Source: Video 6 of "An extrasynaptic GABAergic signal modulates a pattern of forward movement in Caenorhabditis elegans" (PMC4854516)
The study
The authors ask how head motor neurons shape the side-to-side (dorsal-ventral) bending of the head as the worm crawls forward. They use mutants, laser ablation of neurons, calcium imaging and optogenetics, and record freely moving animals.

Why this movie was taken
It shows the crawling of a gar-2(ok520) deletion mutant, which lacks GAR-2, a G-protein coupled acetylcholine receptor found widely in the nervous system, including GABAergic motor neurons. According to the methods, well-fed adult hermaphrodites crawl on an agar plate without food, on a moving stage under a monochrome camera with an infrared LED ring; so the stage may shift the view. There is no fluorescent marker: the worm appears bright on a dark background. One panel, one animal; the caption says it moves down at the start. The camera runs at 30 Hz and the methods say images were saved every 6 frames, but the timing of this file is not stated. No clock or scale bar is visible.

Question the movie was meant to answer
How does a worm lacking GAR-2 bend its head and body while crawling, and how large are the head bends?

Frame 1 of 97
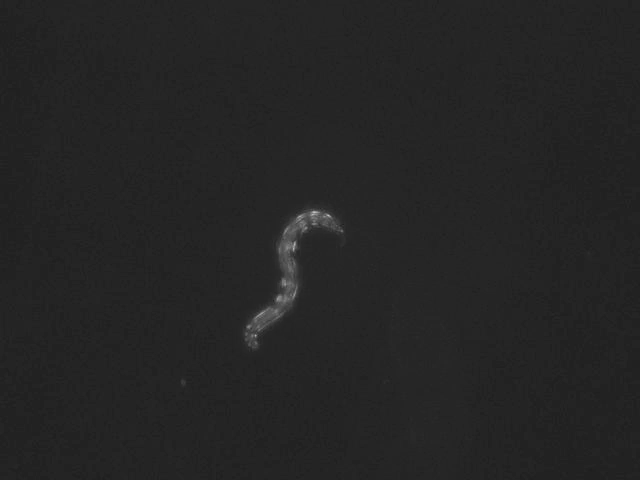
The animal is an adult *C. elegans* lacking GAR-2, already holding the S-shaped posture of crawling: a deep bend near the tapered tail, a shallower opposite bend at midbody, and a sharp turn just behind the blunt end. That blunt end is probably the head, since it points the way the caption says the worm moves.

Worms crawl lying on one side, so these dorsal-ventral bends lie in the plane of the agar. Each bend forms where body-wall muscle shortens on one side while the opposite muscle relaxes. In other work, cholinergic motor neurons excite muscle and GABAergic D neurons relax the opposing side. Stretch-sensitive coupling helps pass bends from head to tail, driving the worm forward. In the head, cholinergic neurons such as SMD help drive bending, while the GABAergic RME neurons are known to limit it.

GAR-2 could let acetylcholine tune those GABAergic cells. If it helps recruit RME as the head bends, its loss should leave bends less restrained and larger. Because GAR-2 is widespread, a change could also arise in other neurons.

One posture cannot show direction or bend amplitude; that needs successive head swings, and ideally a wild-type comparison.

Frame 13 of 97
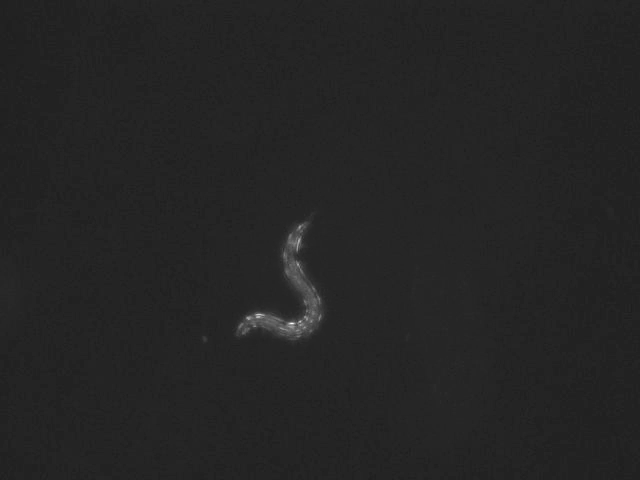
The worm is crawling forward: its head starts bends on alternating sides, and each bend passes back along the body. It first hooks its head sharply to one side, by about 140 degrees, and that curve reaches midbody as the head turns the other way. The opposite bend then comes in two pulses: it reaches about 120 degrees, opens to about 90 while crawling slows to roughly half its pace, and curls again into a U of nearly 175 degrees. This U moves back into the anterior body, and the head tip begins to turn again. The tapered end trails and straightens as its old bend runs off the tail, confirming that the blunt end is the head. Part of the apparent backward shift late in the interval is stage motion.

Alternating head motor output, followed by stretch-coupled body motor neurons, would explain this order. Both head hooks are deep, the second doubling back, which fits weaker RME braking without GAR-2. The first bend, however, flattens by about half on its way to midbody and slips about a fifth of a body length on the agar, so the body does not copy it fully. The head still reverses and the wave still propagates, so the basic rhythm survives. Calling these bends exaggerated still requires wild type, and turning or searching off food could also deepen some swings.

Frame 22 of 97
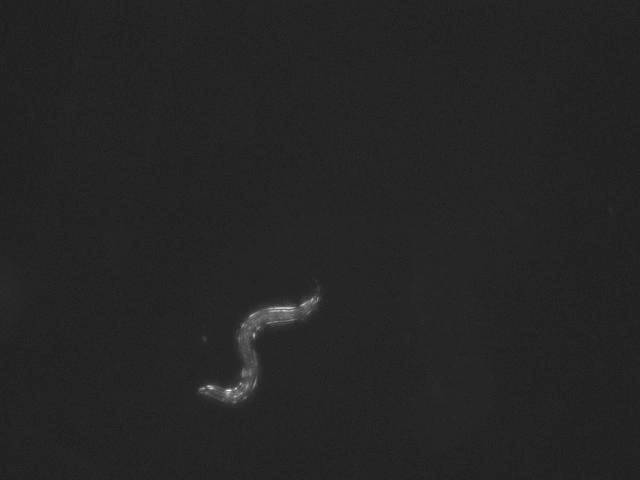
The worm completes two more opposite head swings while crawling steadily forward. Its head tip first curls until it points partly back under the neck, a turn of about 150 degrees, then quickly reverses and turns about 120 degrees the other way. Large bends therefore recur on both sides and are not one isolated turn. By the end the head has straightened somewhat, and the second turn now sits at the neck.

Each bend stays almost fixed on the agar, beside a stationary speck, while the body slides through it. The first new hook thus becomes the midbody bend, and the old midbody bend reaches the tail. Body-wall muscle is therefore handing contraction backward with little slip.

Head motor neurons such as SMD probably still alternate. Without GAR-2, the acetylcholine they release may recruit RME less, weakening the GABA feedback that would curb each swing. The movie cannot show that activity, and wild type is still needed for comparison.

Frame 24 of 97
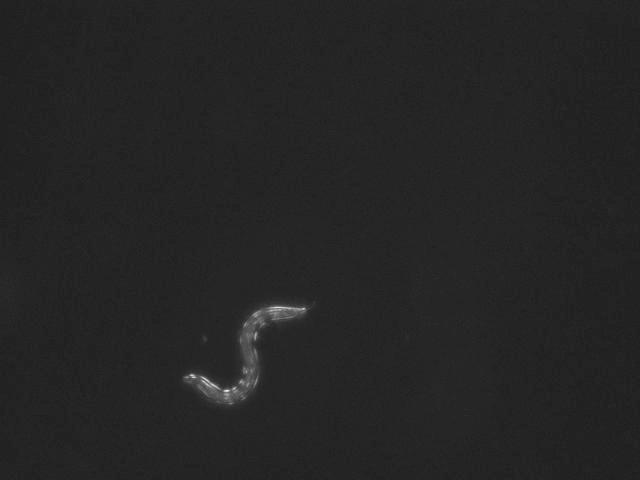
The worm keeps crawling forward by sliding along its own track, and its current head swing is not yet finished. The neck bend stays beside the same speck, but the head now angles farther back along that side, so the total turn grows modestly beyond a right angle. The straightening noted at frame 22 was therefore brief, not the start of the opposite swing. Inner-side neck muscle is probably still shortened, and the tail is drawn in as its last small bend nearly runs off the end.

The nose tip lines up with the neck, then flexes slightly the other way. This could be the next reversal starting at the tip or a small foraging movement, which in other work involves neurons such as RMD; the head muscles are innervated finely enough for tip and neck to bend differently.

A swing that resumes past a right angle would fit weak RME braking without GAR-2, but the gain is small and does not test that link.

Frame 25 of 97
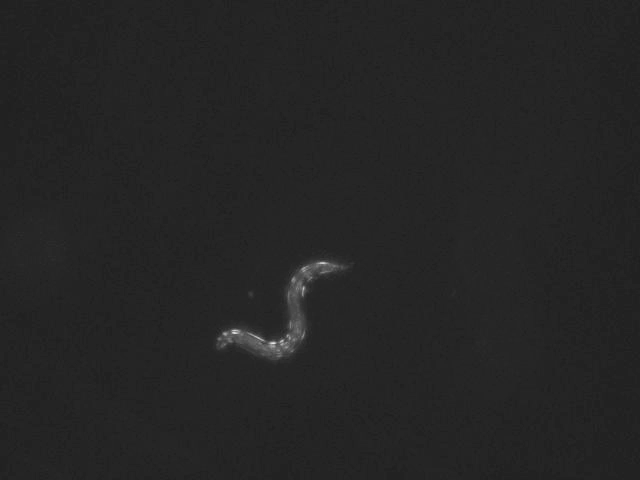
The worm has begun its next head swing, to the side opposite the neck bend, while still crawling forward. The front of its head, which only flexed slightly at frame 24, now turns sharply away from the line of the neck. The neck bend stays fixed relative to the speck as the body slides through it and the tail draws forward; most of the apparent shift of the whole animal is stage motion.

This favours the reversal reading at frame 24 over a small nose movement, although a large foraging flexion remains possible until the bend passes back to the neck. Head muscle on the newly inner side is probably shortening while neck muscle behind it still holds the old bend, as expected if opposing SMD outputs have switched. So without GAR-2 the head can still end a deep swing and reverse quickly. How far this one goes will bear on restraint by RME, which cannot be seen here.

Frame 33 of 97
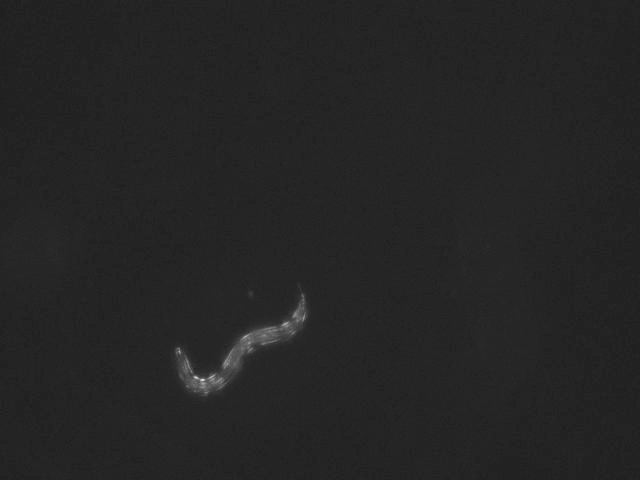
The worm finishes the swing that began at frame 25 and makes an equally deep one to the other side, still crawling forward. The first peaks near 135 degrees, then passes through the neck to midbody, so it was a true head bend and not a foraging flick. The nose tip then reverses first, and the opposite bend spreads backward into a hook of roughly 140 degrees before the head begins to open slightly.

This fits SMD-like head output switching sides while the tissue behind still holds the old bend. The two successive peaks are nearly equal, so head drive shows no sign of favouring one side here.

The older bend flattens to about 40 degrees by midbody, roughly a third of its peak, and drifts about a sixth of a body length tailward relative to the steady speck, so it is less fixed on the agar than the hook before it. Body muscle is probably not reproducing the full head curvature. Weak RME braking without GAR-2 could deepen head bends this way, but neither RME activity nor wild type is shown.

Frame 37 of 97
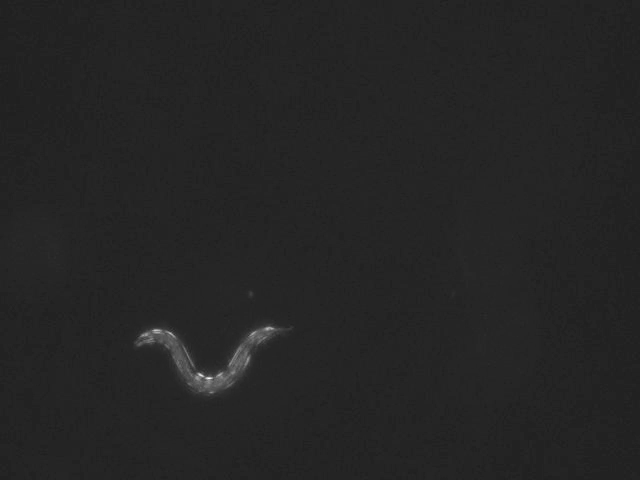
The worm reverses its head again and starts a new bend toward the side opposite the deep hook, without pausing its forward crawl. The slight opening at frame 33 was the start of this reversal: the nose tip deflects first, then the curve spreads back through the head, reaching about a right angle and still growing. SMD-like outputs have probably switched sides, so even a swing of about 140 degrees ends promptly without GAR-2. If RME braking is weakened, it is not what alone allows the head to reverse.

The deep hook stays almost fixed on the agar beside the steady speck while the body slides through it, and reaches midbody with most of its depth. Here body-wall muscle largely reproduces the head's curvature, so the flattening at frame 33 was not a consistent failure of propagation. That older, shallow bend even sharpens somewhat toward the tail, as the last bend runs off the tail tip. Body motor circuits can therefore adjust curvature locally.

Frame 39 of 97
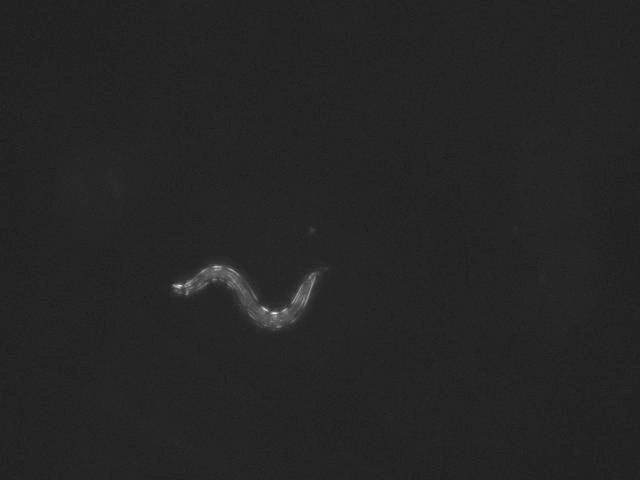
The worm ends this head swing at about a right angle and probably starts the next one, while still crawling forward. The bend begun at frame 37 has passed from the head to the neck, and the nose tip now deflects the other way. The turn hardly deepened before this reversal, so it was already close to its limit at frame 37.

Both bends stay nearly fixed beside the speck as nose and tail advance by similar amounts, so the wave still travels with little slip; the large shift of the whole animal is stage motion. Body-wall muscle keeps most of the deep hook's curvature behind midbody, as the last bend runs off the tail.

SMD-like outputs may be switching sides, though an RMD-driven foraging flexion could move only the tip. Ending this swing shallower than the 140-degree hook shows that swing depth varies without GAR-2. Any weakening of RME braking therefore does not make every swing extreme, and one moderate swing does not exclude it.

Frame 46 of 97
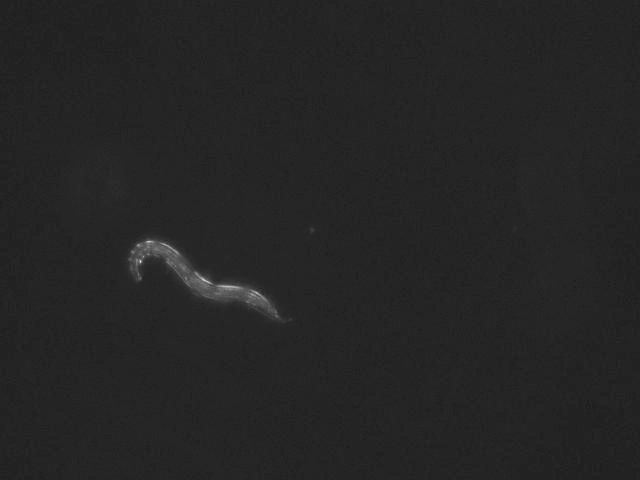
The worm completes one head swing and drives a much deeper one to the opposite side while still crawling forward. The tip deflection at frame 39 was a true reversal: the head turns by about 105 degrees and this bend passes to the anterior body. The nose then switches sides, and the new curve spreads back through the head into a hook of more than 150 degrees, doubling back almost as far as the early U.

Body bends become shallower meanwhile. The first new bend falls to about 40 degrees, less than half its head angle, the bend ahead of it also flattens by about half, and both drift tailward beside the steady speck, suggesting some slip. The old deep hook runs off the tail.

Head muscle can thus bend strongly while body muscle reproduces only part of that curvature. The deep hook fits prolonged SMD drive with weaker GAR-2-dependent RME braking, but strong turning drive off food could also produce it. It is still not opening, so its limit is unknown.

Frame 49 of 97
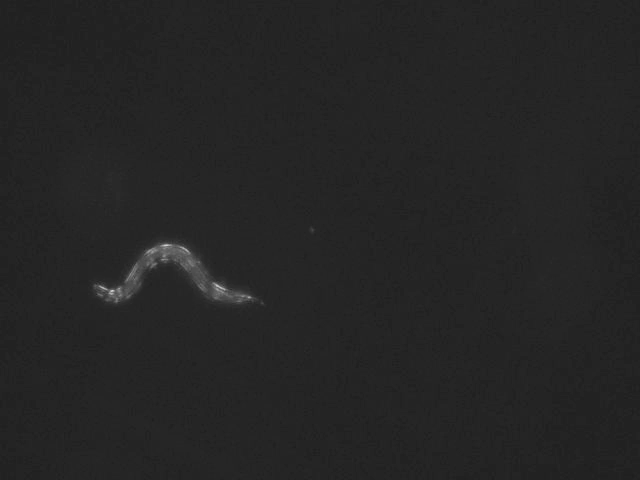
The worm ends its deepest recent swing and turns its head to the other side, still crawling forward. The roughly 150-degree hook noted at frame 46 was therefore close to its limit. The nose tip straightens and deflects first, then the front of the head swings quickly across to about a right angle from the neck. SMD-like outputs have probably switched sides while muscle behind the head still holds the old bend. Because the hook resolves into an opposite bend instead of tightening into an omega turn, it looks more like an oversized crawling swing than a committed turn, though some turning drive cannot be excluded.

The hook passes toward midbody and relaxes to roughly 110 degrees, drifting modestly tailward beside the stationary speck; the shallow bend behind it hardly moves as the tail is drawn in. Body muscle thus keeps much, not all, of the curvature. Deep swings that still end promptly fit weakened GAR-2-dependent RME braking with an intact rhythm, but RME activity is not visible here.

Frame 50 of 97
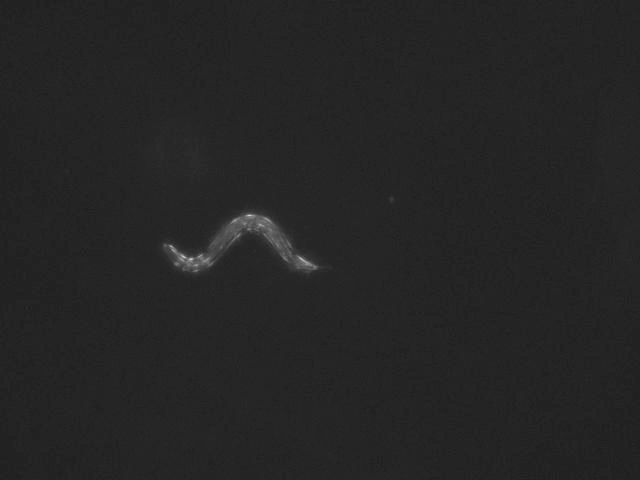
The worm carries its new head swing forward and keeps crawling with a little slip. Nose and tail advance by similar amounts, while the head, midbody and rear bends each drift only 2-3% of a body length tailward relative to the stationary speck; the large shift of the whole animal is stage motion. The bend that had just formed behind the nose now lies closer to the neck, with a longer, fairly straight stretch of head ahead of it. The total turn stays close to a right angle, perhaps slightly deeper, so SMD-like drive to this side probably persists. The nose shows no clear opposite deflection yet.

The midbody bend holds at roughly 100-105 degrees, so the relaxation noted at frame 49 has largely stopped. Body muscle is probably handing this curvature backward nearly intact as the tail follows the same track toward its last bend.

This swing is so far shallower than the preceding hook, again showing variable depth without GAR-2, but it may not be finished and does not test RME braking.

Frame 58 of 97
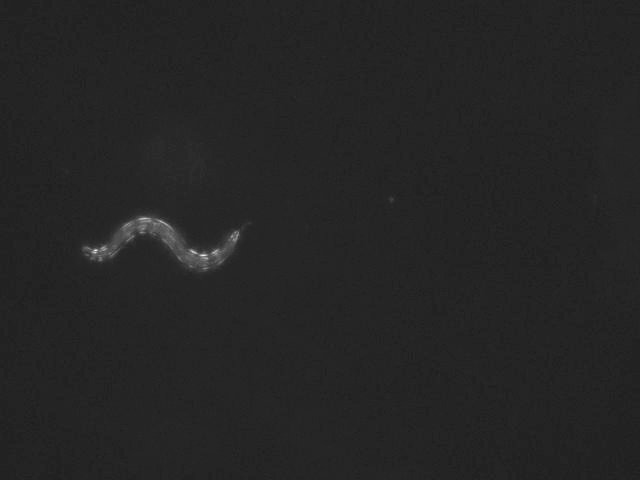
The worm completes two more opposite head swings and begins a third, crawling forward throughout. The swing unfinished at frame 50 deepens to about 125 degrees, then the front of the head flips quickly to the other side, again from the nose tip. That bend reaches roughly 135 degrees before opening to near a right angle as it passes into the neck and the nose tip deflects back. SMD-like outputs have probably switched sides at the flip and may be switching again, though the latest tip movement could be RMD-driven foraging.

The first bend becomes the rear-body bend with most of its depth, drifting only slightly tailward relative to the speck, while the former midbody bend runs off the tail. Body-wall muscle thus transmits this curvature well, with little slip.

Similar turns on both sides fit a regular rhythm without GAR-2. Both are shallower than the 150-degree hook, so any loss of RME braking probably combines with variable head drive to set swing depth.

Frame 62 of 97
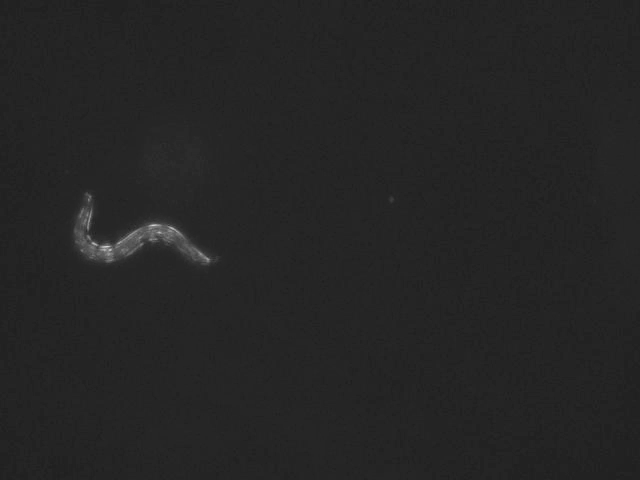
The worm completes a deep new head swing while still crawling forward, confirming that the nose deflection at frame 58 began a true bend and was not just foraging. The curve starts at the tip and spreads back through the head, peaking as a hook of about 140 degrees with the nose pointing partly back along the body. The head then straightens in front of it, leaving roughly 125-130 degrees at the neck. SMD-like drive to the inner side has probably passed its peak at the tip, but the nose shows no clear opposite turn yet.

The midbody bend meanwhile opens from about 90 to 70 degrees and slips slightly tailward relative to the stationary speck, as the rear bend runs off and the tail straightens. Body muscle is again reproducing only part of the head's curvature, as at frame 46.

A head hook this deep after swings near 125 and 135 degrees fits weak RME braking without GAR-2, with variable head drive on top. Neither RME activity nor wild type is shown.

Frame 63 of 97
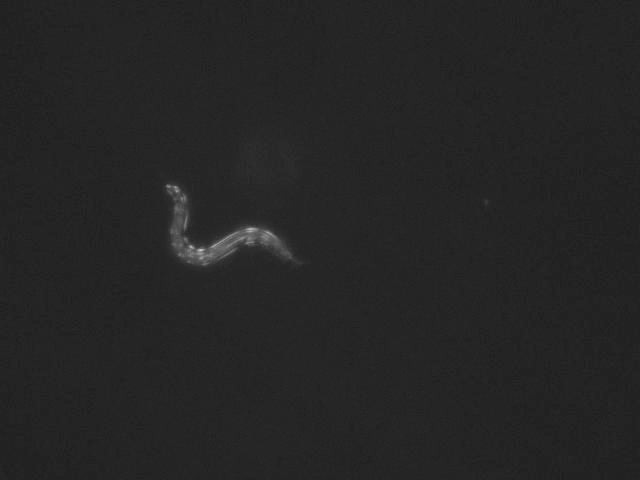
The worm turns the front of its head to the opposite side, ending the 140-degree hook while it keeps crawling forward. The nose, which showed no opposite turn at frame 62, now points some 60-70 degrees away from the line of the neck. This new curve is confined to the front of the head, while the neck behind it still holds about 125-130 degrees.

SMD-like outputs have probably switched sides before the neck muscle relaxes. An RMD-driven foraging flexion is also possible, although similar deflections at frames 39 and 58 became full swings.

The neck and midbody bends stay almost fixed beside the stationary speck as the tail is drawn in along the track. The midbody bend holds near 70 degrees, so the opening and slip seen at frame 62 have paused.

Another deep hook thus ends without tightening into an omega turn. Without GAR-2 the head can still reverse quickly, so any loss of RME braking would mainly affect how far it swings.

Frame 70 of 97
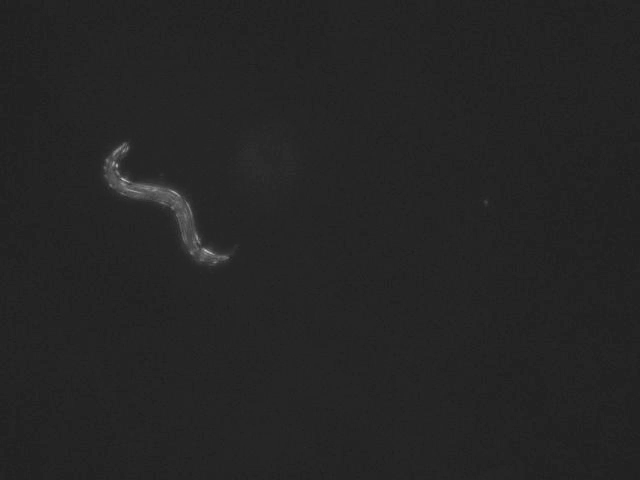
The worm completes one head swing and drives the next to the opposite side, still crawling forward. The deflection at frame 63 was therefore a true reversal and not foraging alone: the head curves to about 115 degrees, then the nose straightens. The tip next flips across, and the new bend spreads back through the head, reaching about 130 degrees with no clear opposite turn yet. SMD-like drive has probably switched sides twice.

The former deep hook becomes the rear bend with most of its depth, staying near 115-125 degrees until it starts running off the tail. The following bend instead opens to about 60 degrees behind the neck and drifts modestly tailward beside the speck. Body muscle is thus transmitting successive bends unequally, probably through local adjustment of contraction.

Swings near 115 and 130 degrees after the 140-degree hook again show variable head drive without GAR-2; weakened RME braking remains compatible but untested.

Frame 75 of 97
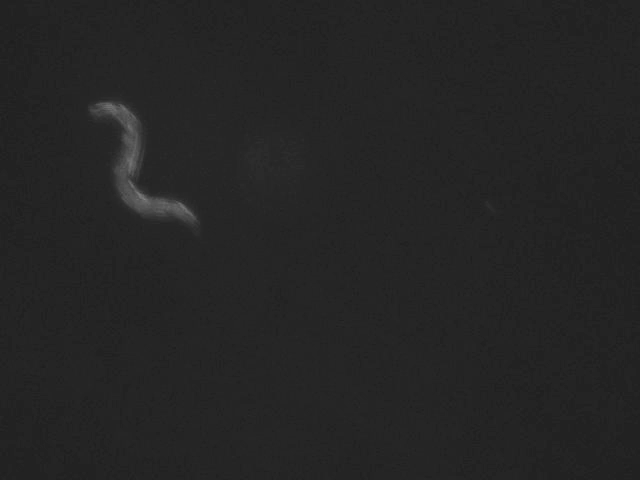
The worm finishes the swing under way at frame 70 and makes another to the opposite side, crawling forward throughout. The hook had nearly reached its limit: the head first straightens in front of it, then the nose tip flips across and the new curve spreads back through the head. The turn passes a right angle quickly and reaches roughly 110-120 degrees, though stage-motion blur makes the last angle approximate. SMD-like outputs have probably switched sides. The nose shows no clear reversal yet, so this swing may not be complete.

The previous head bend reaches midbody at about 100-105 degrees, retaining most of its depth, although it drifts modestly tailward against the stationary speck. The shallow bend ahead of it in the wave runs into the tail as the old rear bend disappears. Body-wall muscle thus copies this head curvature better than the preceding bend's, with some slip.

Large swings keep recurring on both sides without GAR-2, compatible with weaker RME braking of an intact rhythm, but RME activity and wild type remain unseen.

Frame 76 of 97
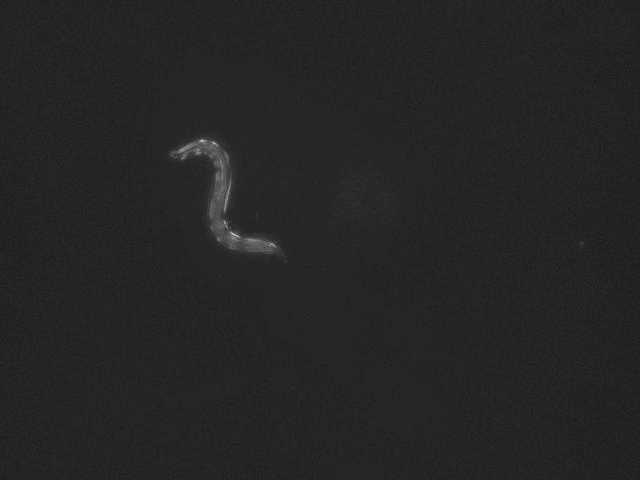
The worm carries its current head swing slightly further while crawling forward with almost no slip. The head now turns about 120-125 degrees from the line of the neck, and the nose has dipped farther toward the inner side, so the swing was indeed incomplete at frame 75. This sharper view firms up that earlier angle, but blur leaves the small gain uncertain. The nose shows no clear opposite turn, so SMD-like drive to the inner side probably persists.

The head and midbody bends stay nearly fixed relative to the stationary speck as the nose advances and the tail is drawn in; most of the animal's displacement is stage motion. The midbody bend holds at roughly 100 degrees and its slip has paused, while the shallow bend at the tail flattens and runs off. Body-wall muscle is therefore handing this curvature backward nearly intact.

Another deep swing fits weaker GAR-2-dependent RME braking, but one short step does not test it.

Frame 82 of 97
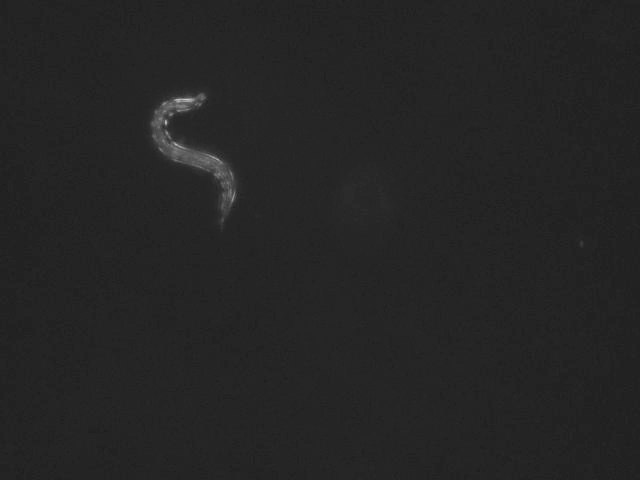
The worm ends its 120-125 degree swing and drives a deeper one to the opposite side, crawling forward without a pause. The swing at frame 76 was therefore essentially at its limit. The nose tip flips across first, while the neck still holds the old bend. The new curve then spreads back through the head, growing steadily into a hook of about 140 degrees. SMD-like outputs have probably switched sides and kept driving. The nose tip now tilts slightly outward, either a first sign of reversal or a small foraging flexion.

The former head bend opens to about 80-90 degrees as it passes rearward and slips modestly tailward relative to the speck, mostly while the head is flipping. The old midbody bend runs off the tail. Body muscle again copies only part of the head's curvature.

This hook is as deep as the one at frame 62 and bends toward the same side of the body, which is also the side toward which the worm's path has been curving. The still deeper hook at frame 46 was on the other side, so large swings are not confined to one side, but these two do not speak against a turning bias. They remain compatible with weaker RME braking without GAR-2, though RME activity and wild type are not shown.

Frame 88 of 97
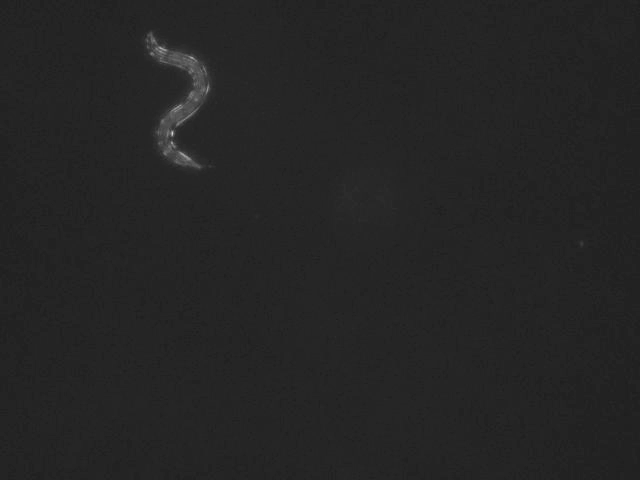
The worm ends its deep hook, swings its head to the other side and probably begins another reversal, crawling steadily forward. The outward nose tilt at frame 82 was therefore the start of a true swing. The front of the head flips across quickly, and the nose curls until the turn peaks near 145 degrees. As the curve spreads toward the neck it opens to about 120 degrees. The nose tip now angles some 60 degrees the other way, suggesting another SMD-like output switch, although an RMD-driven foraging flexion could look similar.

The speck and view hold still, so this displacement is real crawling. The old hook becomes the rear-body bend at about 125 degrees, easing mostly as the head flips and slipping slightly tailward, while the preceding bend runs off the tail. Body muscle thus keeps most of this curvature.

Two successive, similarly deep swings on opposite sides fit an intact rhythm with weaker RME braking without GAR-2, but RME activity and wild type remain unseen.

